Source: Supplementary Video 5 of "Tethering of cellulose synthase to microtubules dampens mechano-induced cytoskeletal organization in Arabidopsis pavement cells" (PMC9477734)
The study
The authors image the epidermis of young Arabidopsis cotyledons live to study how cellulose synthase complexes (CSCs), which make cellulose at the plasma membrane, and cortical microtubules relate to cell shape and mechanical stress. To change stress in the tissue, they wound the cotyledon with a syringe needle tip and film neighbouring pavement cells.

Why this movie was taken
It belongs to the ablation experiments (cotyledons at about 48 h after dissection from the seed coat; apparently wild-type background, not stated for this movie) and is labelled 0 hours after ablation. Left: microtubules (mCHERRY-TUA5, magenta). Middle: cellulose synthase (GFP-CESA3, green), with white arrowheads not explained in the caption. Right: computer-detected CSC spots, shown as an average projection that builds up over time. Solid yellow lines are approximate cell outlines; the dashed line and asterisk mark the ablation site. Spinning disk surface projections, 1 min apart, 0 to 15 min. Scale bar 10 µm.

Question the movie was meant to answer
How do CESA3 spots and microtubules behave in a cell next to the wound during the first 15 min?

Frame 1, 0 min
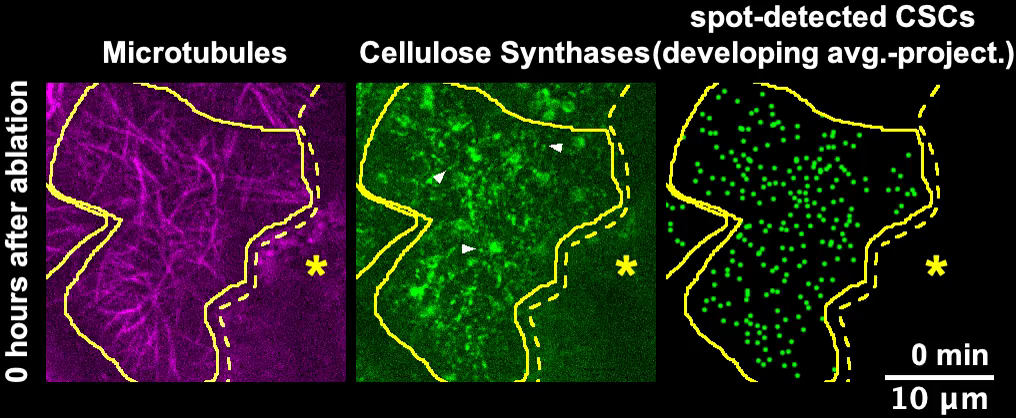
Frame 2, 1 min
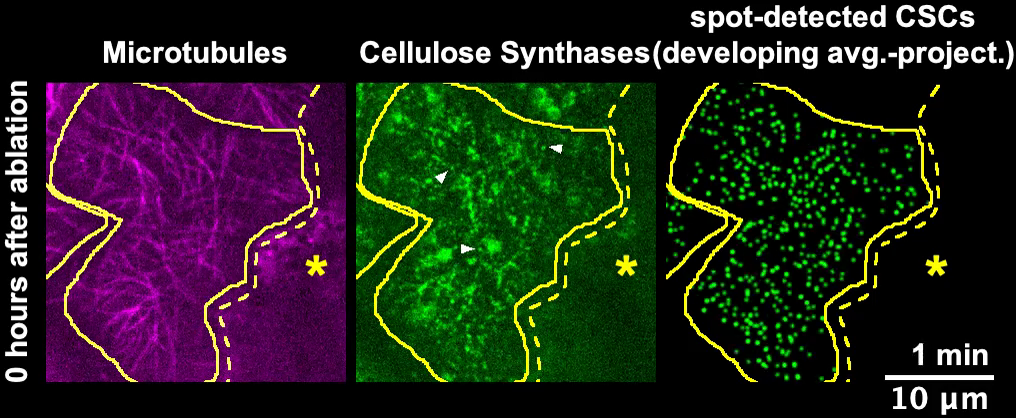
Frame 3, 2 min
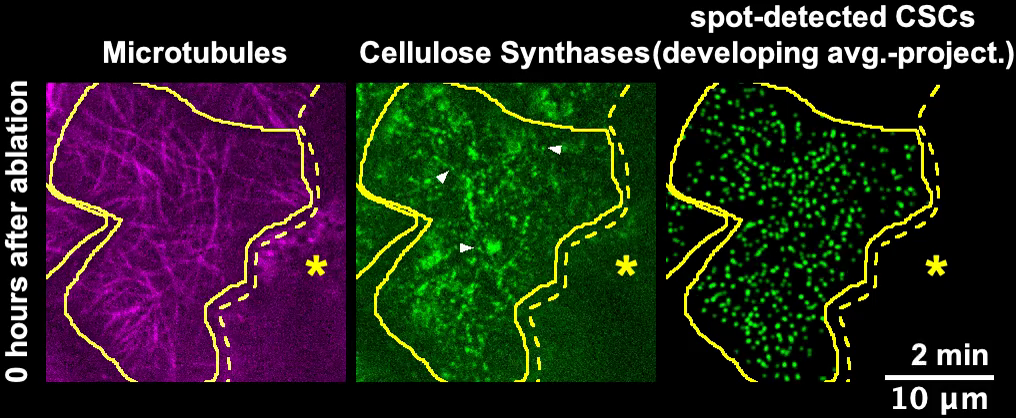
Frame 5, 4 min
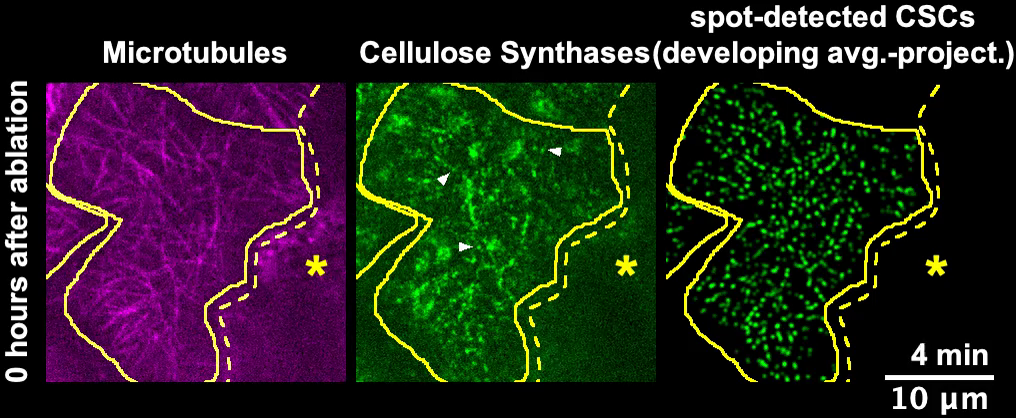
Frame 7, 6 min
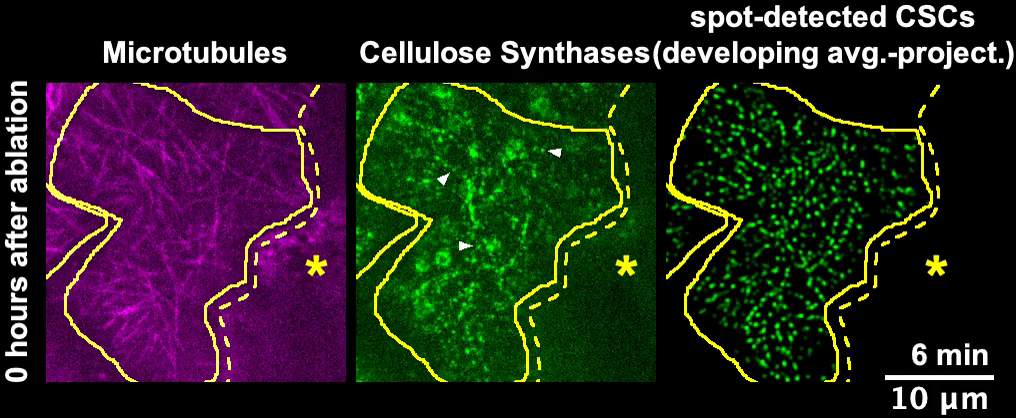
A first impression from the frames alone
The early displacement may be partly a relaxation of the cell surface and not only residual cellulose synthesis. Seen: from 0 to 4 min the upper-left puncta go toward mid-cell, the wound-side ones toward the lower lobe, and the lower ones up and away from the wound. Judged by eye from arrowhead positions, these three moves resemble a slight inward turn of the surface around mid-cell. The large body beside the lower arrowhead also ends slightly farther from the wound, and all steps shrink together toward zero. Inference: a neighbour's death could let the outer wall contract or shear viscoelastically over a few minutes, carrying stationary synthases with it. They would then have been stalled from the first frame. Against this, the notes found neighbouring puncta going different ways, and three chosen puncta cannot establish a strain field. The two readings give opposite conclusions about whether synthesis was ever active here.

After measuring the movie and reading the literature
Cellulose enzymes moved themselves, then stalled after wounding
In one leaf cell beside a fresh wound, 79 of 90 tracked cellulose-enzyme spots moved about a third of a micrometre and then all but stopped, and because neighbouring spots often moved in opposite directions while the microtubule layer barely shifted, a sliding or shrinking cell surface does not explain the movement.

Cellulose synthase complexes glide in the plasma membrane as they spin out cellulose, usually along microtubules and in both directions. The first reader asked whether the small early movements in this wounded cotyledon were instead a slackening cell surface carrying complexes that had already stalled. The decisive experiments (wall beads, a membrane marker in the same cell, synthesis blocked beforehand) cannot be run here, so the test is geometric: a moving surface must carry neighbours the same way.

The movements are real. The three arrowed puncta travel about 4 pixels (0.35 µm) and stop; 83 of 90 tracked puncta move in the first four minutes, and in 79 of 90 the next four minutes bring less than half as much.

They do not form a smooth field. Fitting translation, rotation and strain explains 4% of the variance and predicts nothing in held-out tracks. In 0 of 83 movers does the fit remove more than half of the movement; when a 3.5% contraction with a slight turn is added to stalled puncta, it does so in 29 of 37. Of 118 moving pairs within 2 µm, 43 run opposite ways and 57 together; the synthetic field gives no opposed pairs. The closest neighbours do tend to agree (14 of 47 have an opposite one), as expected on shared tracks. Movement axes follow local microtubules modestly (p 0.005).

Microtubules give a second landmark. Over the same minutes they expand by 0.3% and do not rotate, and an imposed 3.5% warp is recovered. They are not wall beads, so strain below about 0.5% remains possible, worth less than a pixel. One measurement favours the reader: CESA3 tracks rotate by about half a degree with a confidence interval above zero. It is absent in the same cell's copy in Video 6 and in microtubules.

In Video 6, which contains the same recording, 4 of 4 measured regions move about 0.3 µm and then nearly stop. None of three flat cells contracts. The left cell shows a slight rotation, and one domed cell an unstable convergence. All come from one cotyledon.

The paper already says that moving foci stop after ablation, marks movers that stall in Fig. 5d and counts them in Fig. 5f,g. Only the passive-surface check is additional, and it is negative.

Untested: what stops the complexes, and whether they were producing cellulose. Initial speeds, about 135 nm/min, lie below the roughly 225 nm/min plotted for unwounded cells of this age, so slowing may have begun before filming. Drift correction of unspecified mode might hide a uniform strain but cannot create opposed neighbours.

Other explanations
1. Surface relaxation carrying already-stalled CSCs (first reader), about 3% as the main cause. For: common decay; small CESA3 rotation, not reproduced in the Video 6 copy. Against: 0 of 83 movers mostly explained; opposed neighbours, one 15 px from the lower arrow (cos -0.95); microtubules not contracting.
2. Small relaxation (up to about 0.5% strain) on top of CSC movement, about 10%, compatible with the main reading. Under 1 px at the cell edge. Microtubules instead show a 0.3-0.4% expansion per 4 min that continues after the stall, so it is not a decaying relaxation; growth, flattening or registration is untested.
3. Drift or focus change, under 2%: whole-cell shifts at most about 0.23 px per frame, and drift cannot oppose neighbours.
4. Tracking mismatches, about 3%: median straightness 0.92; first and later steps agree at cos 0.87. Puncta moving over 3.2 px/min are not linked, so fast ones are missed.

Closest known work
Nearest, opened: PMC9477734 (source). Same: moving CSCs stall after ablation. Differs: no test of a passive strain field. Left as new: only that control, for one cell, with a negative result for relaxation.
PMC3985187 (opened, passages): cutting the cotyledon opens a gap and displaces cut edges outward, consistent with tension release. Differs: tissue scale, no CSCs, no minute-scale strain of a neighbour's outer wall in the passages read.
PMC6161165 (opened, passages): CSC displacement as a measure of enzyme activity, also MultiStackReg-corrected. Differs: hypocotyl, no wound.
PMC5678151 (abstract only): CSC speed 164±78 nm/min in Brachypodium.

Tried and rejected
Block correlation of CESA3: uninformative, opposing puncta cancel. Radial, tangential and wound-directed bias: none clear (radial -0.42±0.35, tangential +0.43±0.25, away from wound -0.50±0.30 px). Quadratic and kernel fields: no out-of-sample prediction. Contraction in flat Video 6 cells: left +0.006, upper right +0.008, CIs include 0; lower right EV below null. Stalled phase of Video 6: a faint smooth field is found (EV 11.8%, div 0.0025), showing the test can see one and that it is expansion. Video 1: steps stay about 1.5-2.4 px, no arrest, but only 7-16 straight 4-min tracks per window, one window above its null (0.348 vs 0.319), so not usable as a field control.

